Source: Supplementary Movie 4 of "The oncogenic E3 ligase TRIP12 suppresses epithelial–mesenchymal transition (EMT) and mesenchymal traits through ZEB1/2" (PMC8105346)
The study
The authors stably deplete TRIP12 with shRNA in the human breast epithelial line MCF10A, add ectopic TRIP12 back in some lines, and test cell adhesion genes, cell shape and cell movement.

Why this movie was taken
It is one of a set of wound-healing assays comparing control and TRIP12-depleted cells, each with empty vector (LHCX-vector) or ectopic TRIP12 (LHCX-TRIP12). This one shows shTRIP12-2 (6427-6447) cells expressing LHCX-TRIP12, without cell tracking drawn on. Cells were seeded densely in a 24-well plate in serum-free medium with additives, scratched vertically with a 10 µl pipette tip, washed, and imaged live. Single panel, greyscale transmitted light (looks like phase contrast), no fluorescent marker; 10X; red scale bar 100 µm. The wound is the vertical gap between the cell layers at left and right. Images were taken every 0.5 h; no clock is printed, and whether each of the 46 movie frames is one such image is not stated.

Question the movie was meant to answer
How do these cells move after the scratch: in which directions, and together or as separate single cells?

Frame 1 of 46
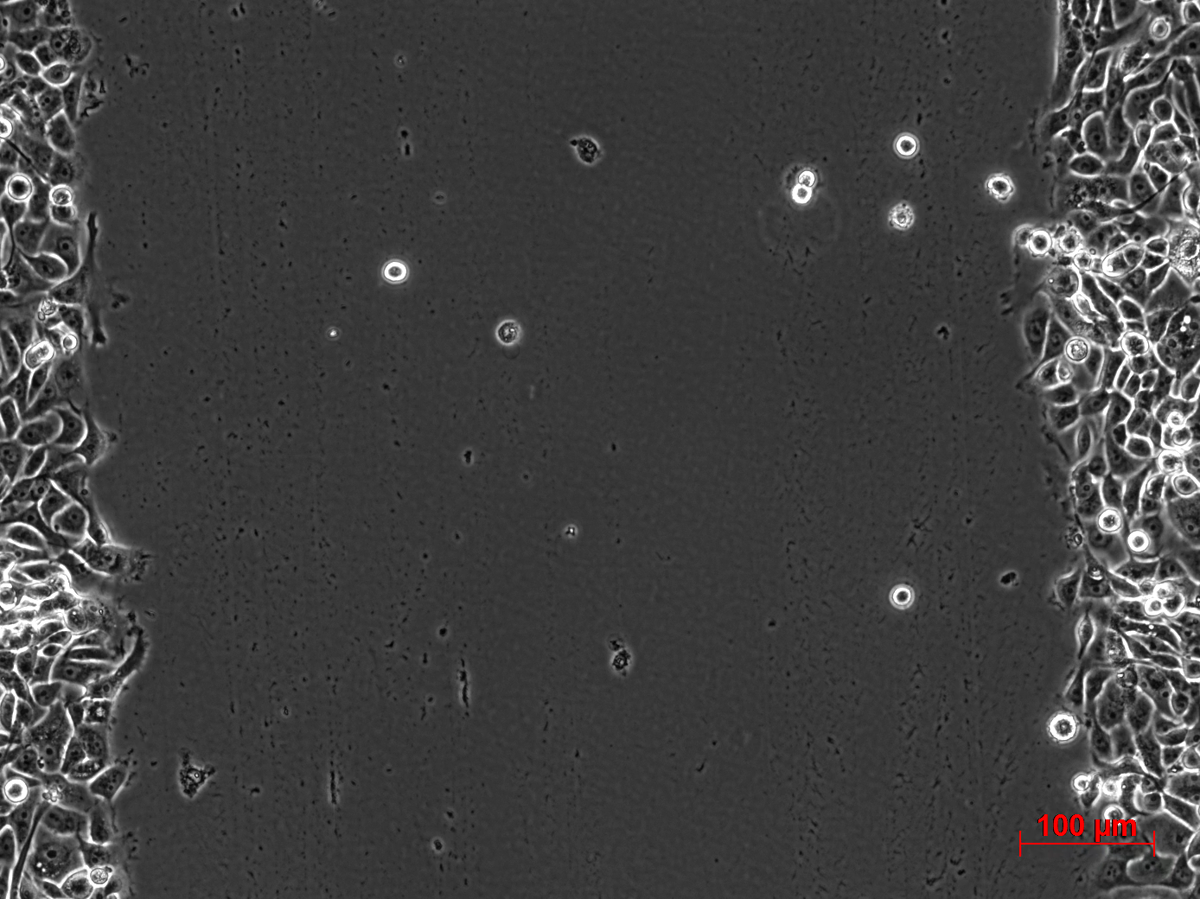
Two sheets of MCF10A breast epithelial cells face each other across a freshly scraped strip roughly 700 µm wide. These cells are non-tumorigenic and are known to join through adherens junctions containing both E- and P-cadherin, with P-cadherin apparently the more important for holding them together (PMC2910720). When a scratch removes neighbours, edge cells typically extend Rac- and Arp2/3-driven lamellipodia, grip the substrate through integrins, and pull followers along through those junctions. Weaker cohesion would instead let cells leave singly and wander. TRIP12, a nuclear E3 ubiquitin ligase, has been depleted here and then supplied again ectopically, so the movie probes how the sheet moves when TRIP12 is returned; judging a rescue needs the companion movies.

At this moment the tissue has been wounded but has barely responded. Behind both margins the cells are packed and mostly polygonal, with tight borders, alongside some elongated cells, so contacts look largely intact, although phase contrast cannot show the junction proteins. The margins are ragged, and a few edge cells carry thin, flattened fringes or points toward the gap, which could be early protrusions or remnants of tearing. The bright, round cells in the gap and on the sheets are probably detached, dying or not yet reattached; some within the sheets could be in mitosis. No cell has visibly spread in the open strip.

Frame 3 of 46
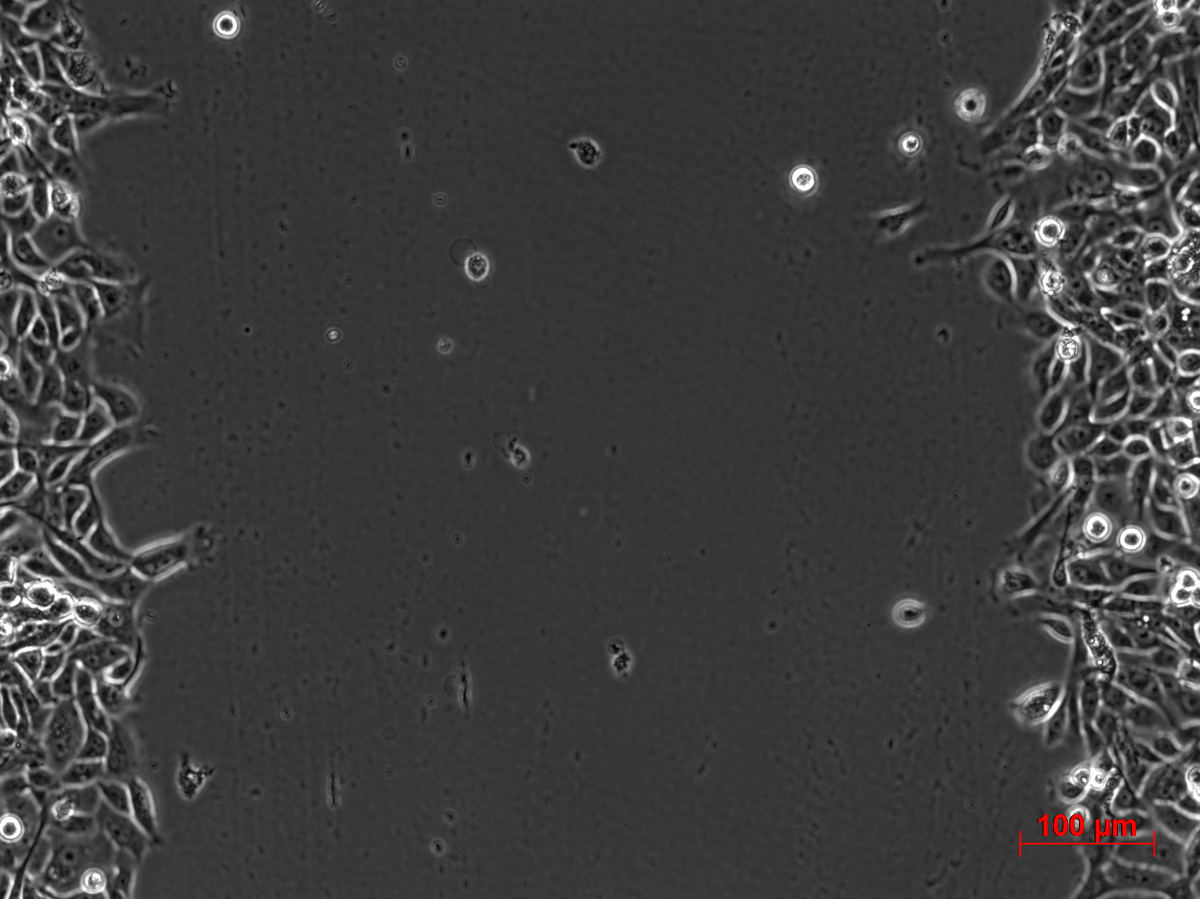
The wound edge has become polarized and motile, with cells on both margins now pushing mostly into the open space. On the left, the cell that had a fringe in the first frame has elongated into a leader about 40–50 µm farther out, which favours a true protrusion over torn remnant there. Another long cell projects above it, and comparable processes reach out from the right margin. Rac/Arp2/3-driven actin growth with new integrin adhesions probably powers this, though neither is visible. The leaders remain joined to cells behind them, and the margins between them advance less, so the early movement is uneven but mainly connected.

The lone spindle cell off the right margin is not clear evidence of escape from the sheet: it most likely came from a loose round cell that flattened onto the substrate. Another round cell farther down is flattening too, so at least some of these cells are viable and reattaching.

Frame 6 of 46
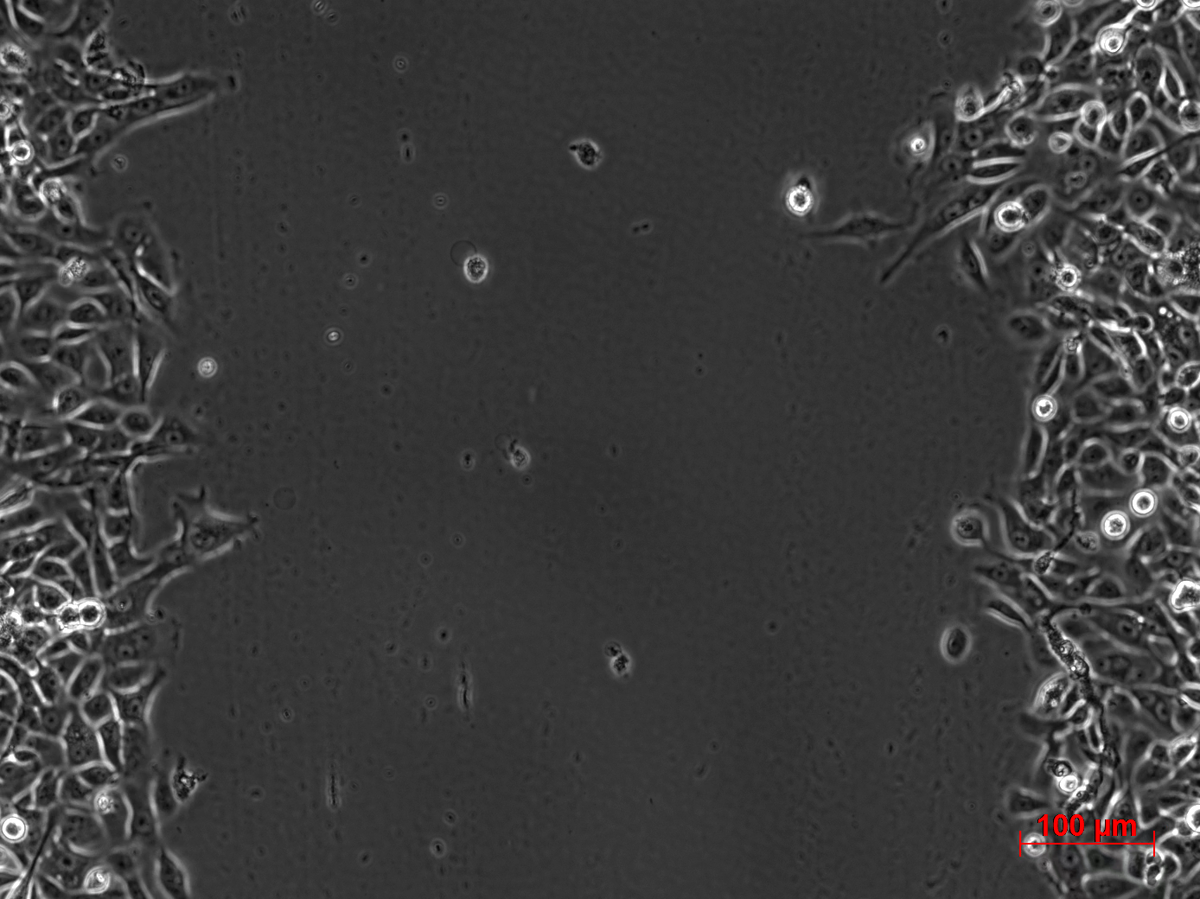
The margins are now moving collectively, but unevenly, with multicellular fingers on the left and looser cells on the right. Both left leaders have gained about 35–45 µm, and followers are moving up behind them: a second cell runs alongside the upper leader, while the lower one has broadened into several points yet stays joined to the sheet by a stretched neighbour. Cells between them advance too, so traction at the front is probably being passed back through junctions.

On the right, the upper cells stream obliquely into the gap behind long processes, whereas the middle stretch hardly advances and its edge cells lie along the margin, perhaps under tension from a contractile actomyosin cable. Several cells here look weakly held: a spindle cell has pulled partly clear of its neighbours, and a rounded cell farther down bulges out on a thin stalk. The lone spindle cell crawls farther into the gap, but the flattening cell moves back toward the sheet, so isolated cells show no common direction.

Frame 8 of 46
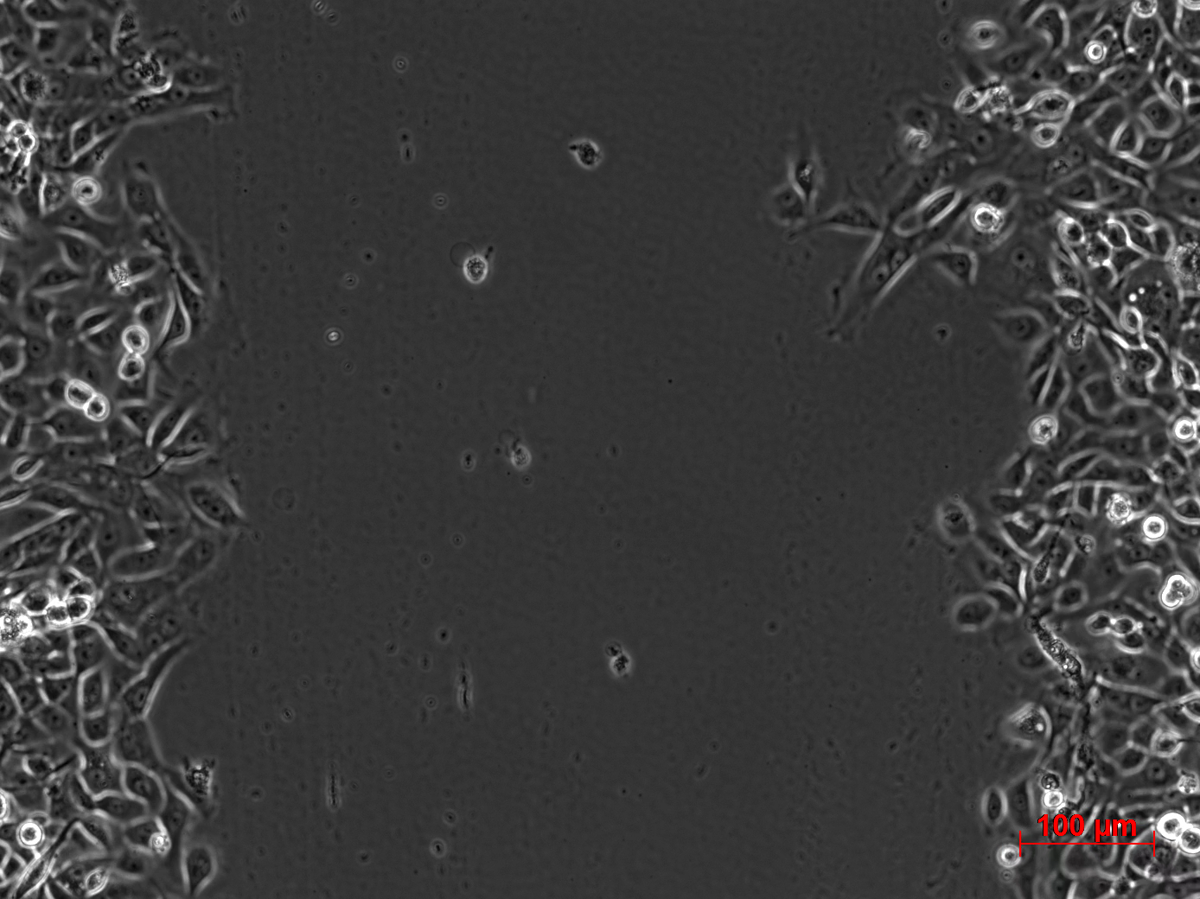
The left sheet has started to even out: its followers are catching up while its leaders pause. The tips of both left leaders hold roughly in place, but the cells between them press outward about 25–30 µm, and the stretched link behind the lower leader has filled into a broad, continuous group. Probably the junctions hold the leaders back until their neighbours gain traction.

On the right, the upper stream is the fastest part, its front process about 55 µm farther along its oblique path. It now touches the lone spindle cell. The bright body beside that spindle, already two-lobed when the wound was made, has spread into two flattened cells, so a loose pair probably reattached to the substrate rather than divided just now. The partly separated spindle cell noted earlier has rejoined the stream, and the flattening cell has docked on the lower margin, so these separations look reversible. The middle margin still lags.

Behind the left edge, a cell rounded up and then became a tight doublet, consistent with division, so proliferation may also add cells.

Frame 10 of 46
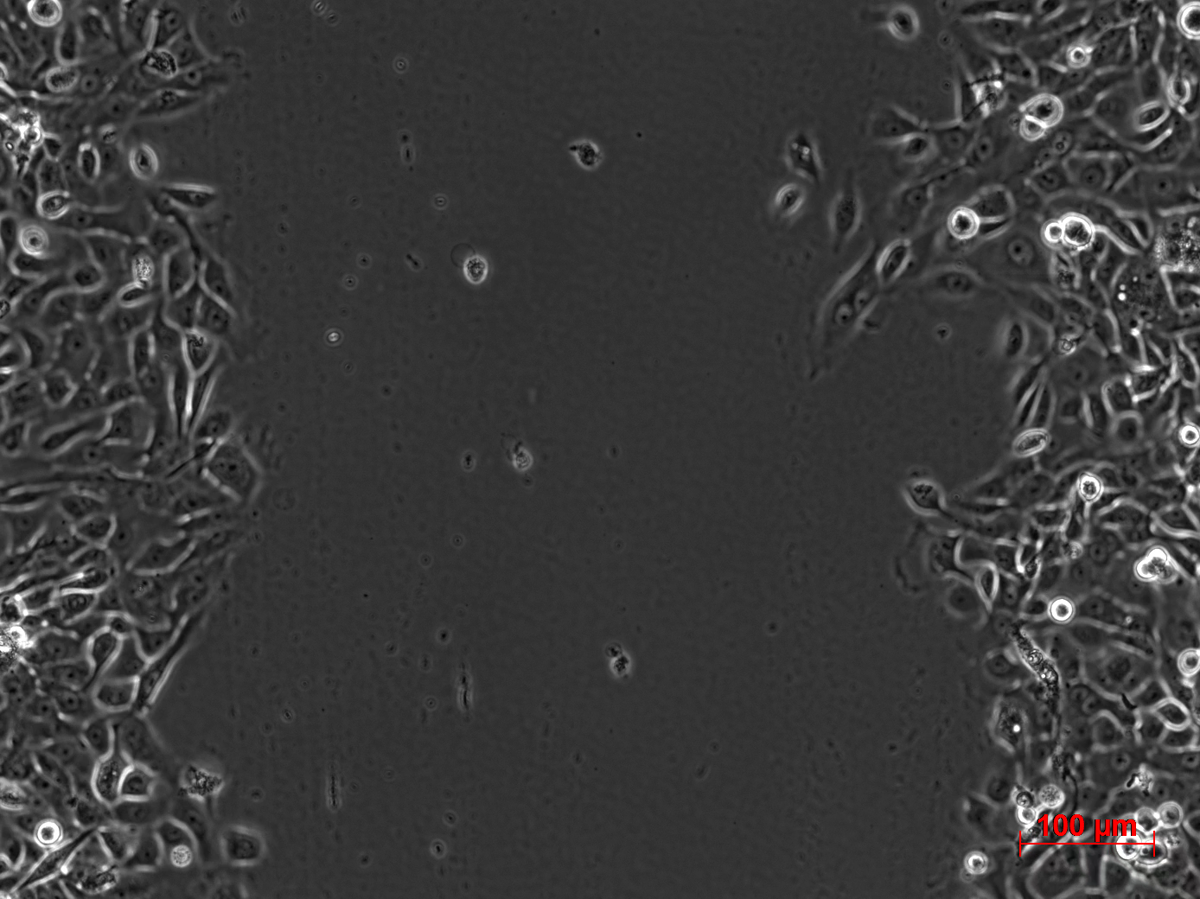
Both margins keep advancing, but cohesion at the right front is uneven. The contact between the upper stream and the lone cells did not last: the front spindle cell withdrew its process, then lost its visible link to the stream. The lower lone cell rounded up, and all three now sit apart. This resembles contact inhibition of locomotion, or adhesions too weak to mature; it tempers the earlier view that separations reverse. The main leader meanwhile gained about 30 µm on its oblique path with followers close behind.

Farther down the right margin, the bulging rounded cell has crawled out about 30 µm while a trailing process still ties it to the sheet. The neighbour below has spread a broad, ruffled lamellipodium, so a second front is forming while the stretch between still lags.

The left sheet stays continuous, filling its notch and moving up to about 25 µm between leaders. The bright doublets behind it flattened back in, supporting division, although individual daughters cannot be followed.

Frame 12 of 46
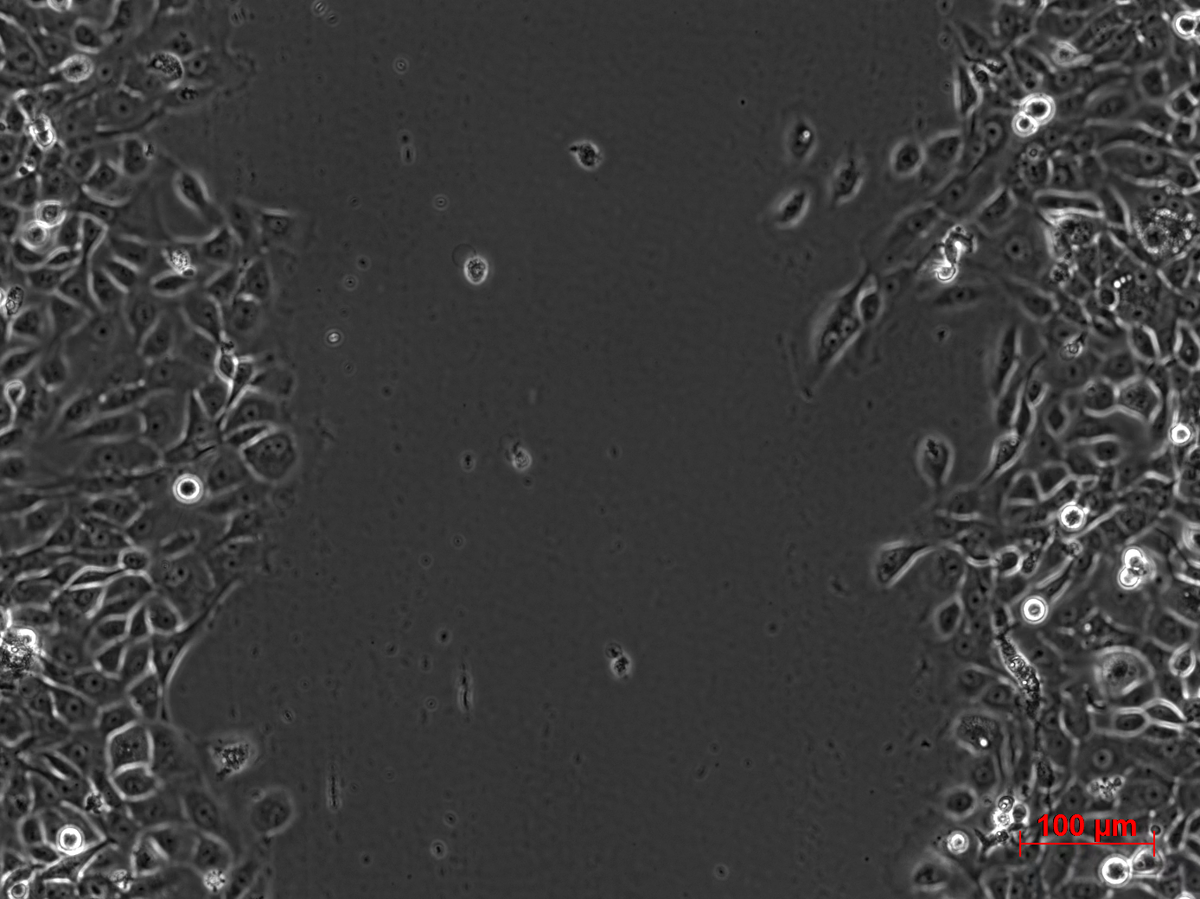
The left sheet now carries the steadier advance, moving out about 25–40 µm along most of its length with cells still in contact. Near its upper part, a spindle-shaped edge cell has apparently turned outward and spread at the front, some 60 µm farther out with neighbours close behind, so leadership is probably passing between cells. Lower down, a long edge cell stretches over a concave stretch that lags, suggesting tension along the margin.

On the right, the stream's leader has slowed to about 15 µm, though its follower stays attached. The three lone cells remain apart with little net progress, so separation alone gives no directed movement. At the second front, the cell with the broad lamellipodium has narrowed into a spindle about 30 µm ahead on a stretched link, while the tethered cell above moves along the margin rather than outward. In the lagging stretch, edge cells are elongating toward this front.

A bright round cell on the stream became an irregular cluster, possibly apoptosis.

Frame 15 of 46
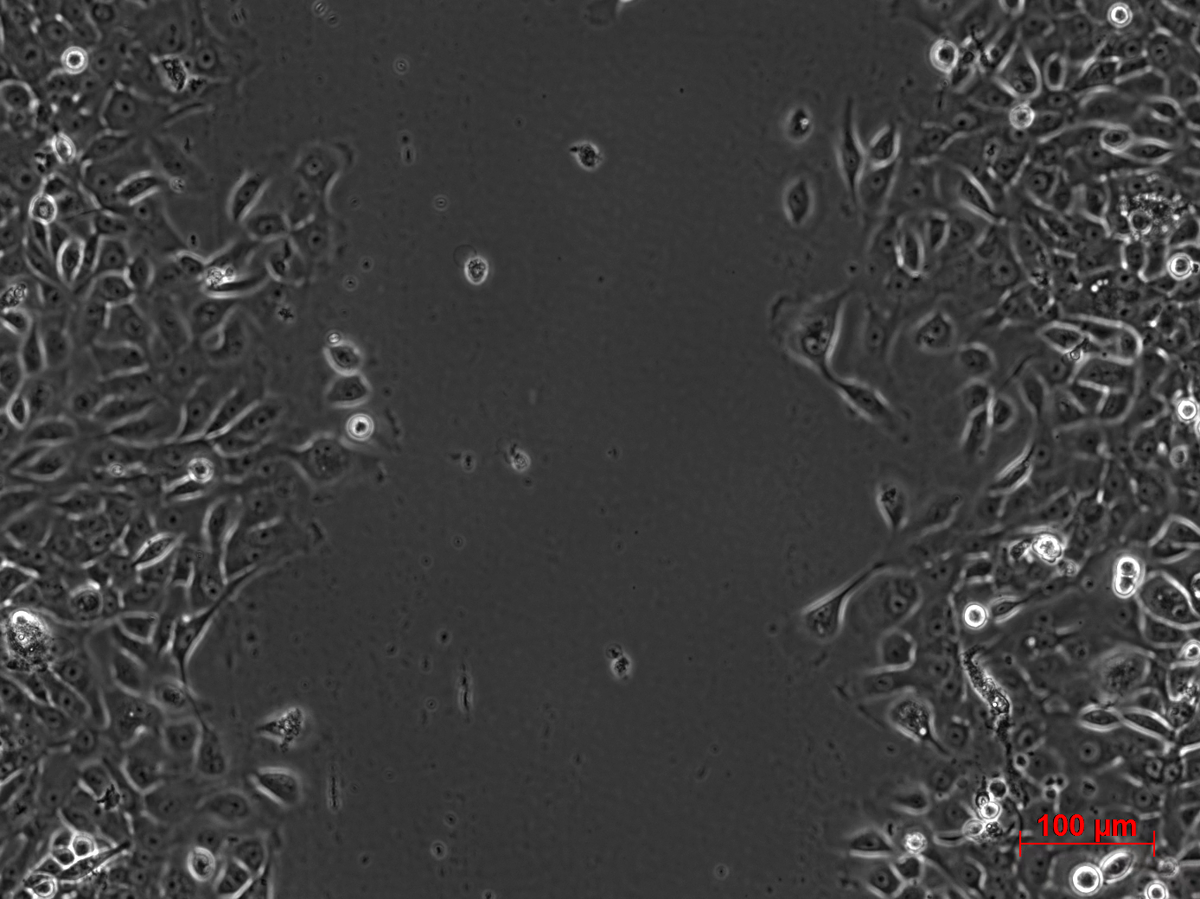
The right sheet is now advancing along most of its length, closing the contrast with the steadier left. The cells behind the lagging middle stretch have moved out roughly 30 µm, and several have broadened, so the concave edge is filling, which argues against any lasting contractile restraint there. Below it, the second front's spindle leader gained about 60 µm on a stretched but unbroken link, with followers spreading close behind.

The upper stream has stopped moving straight ahead: its leader turned and opened a broad lamellipodium into the gap, while its follower slid past its flank and now points away, joined by a narrow bridge. Neighbours thus change places while staying in contact, suggesting fluid junctions. One lone spindle cell now borders the advancing sheet; the other two barely moved.

On the left, leaders gained 35–60 µm, but cohesion is failing locally. A cluster of spindle cells at the mid-margin gave way to three compact, rounded cells that now stand in a row off the edge, the lowest fully round. Edge cells probably rounded up and let go; two of them began as a tight bright pair, so a division cannot be excluded. Just behind this front, a round cell became a doublet, a better sign of division. The irregular cluster on the right stream is gone, leaving apoptosis unconfirmed.

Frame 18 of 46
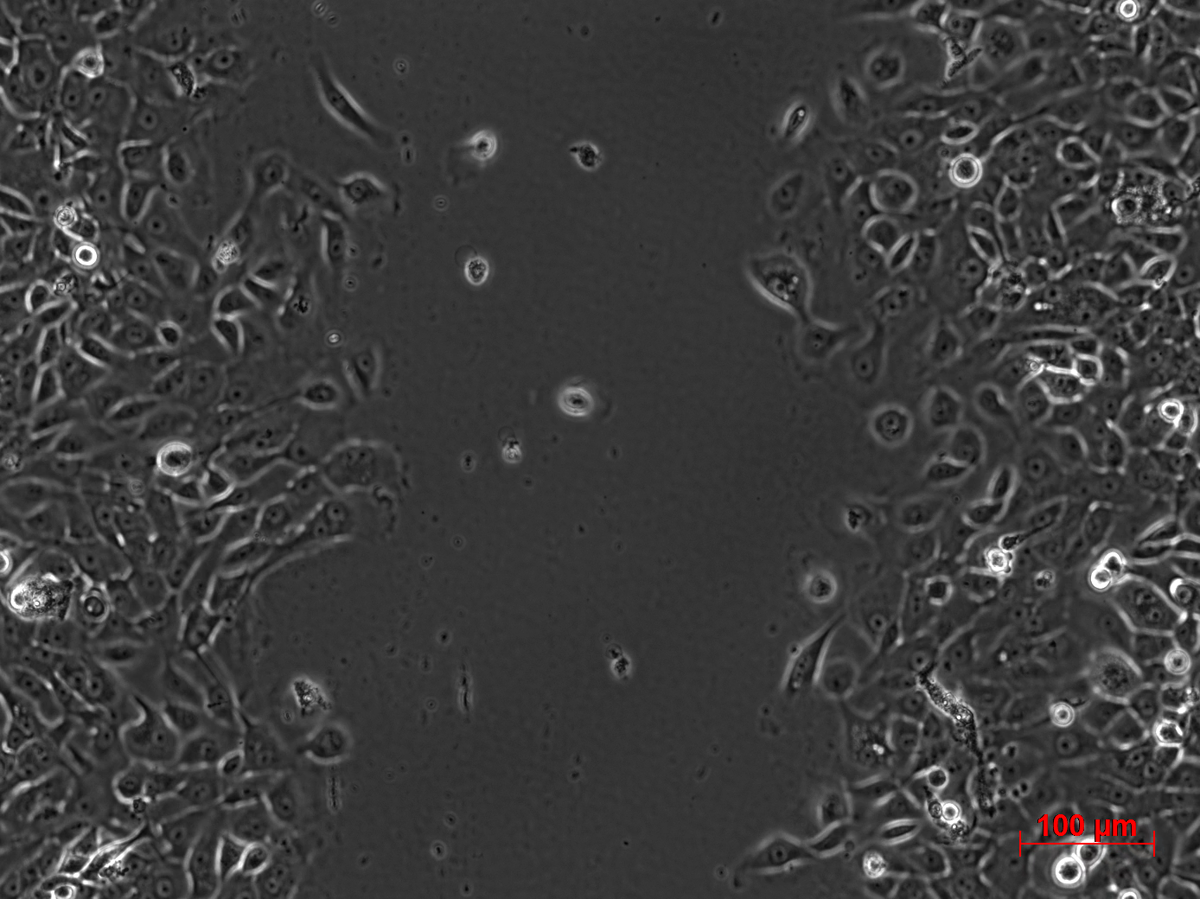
Single cells are leaving the left sheet while the bulk of both sheets stays connected. The bright round cell of the three-cell row has travelled about 160 µm into the gap, elongating partway and rounding again. A second cell apparently rounded near the upper left edge, then emerged as a spindle clear of its neighbours. Rounding beforehand suggests loosened junctions and substrate grip, perhaps around mitosis, although passive drift could explain part of the first cell's rapid travel. Not every loose cell comes out of a sheet: one entered from beyond the field and moved about 125 µm in two frames, obliquely along the gap toward the left sheet, and a rounded cell appeared from one image to the next beside the right second front, probably settling there. Solitary movement is thus quick but without a shared direction.

The sheets themselves gained roughly 15–50 µm at their leaders. On the right, the stream's follower swung back behind its leader, still joined, supporting fluid contacts. The second front's leader turned along the margin as followers caught up, while a cell farther down pushed a long process outward.

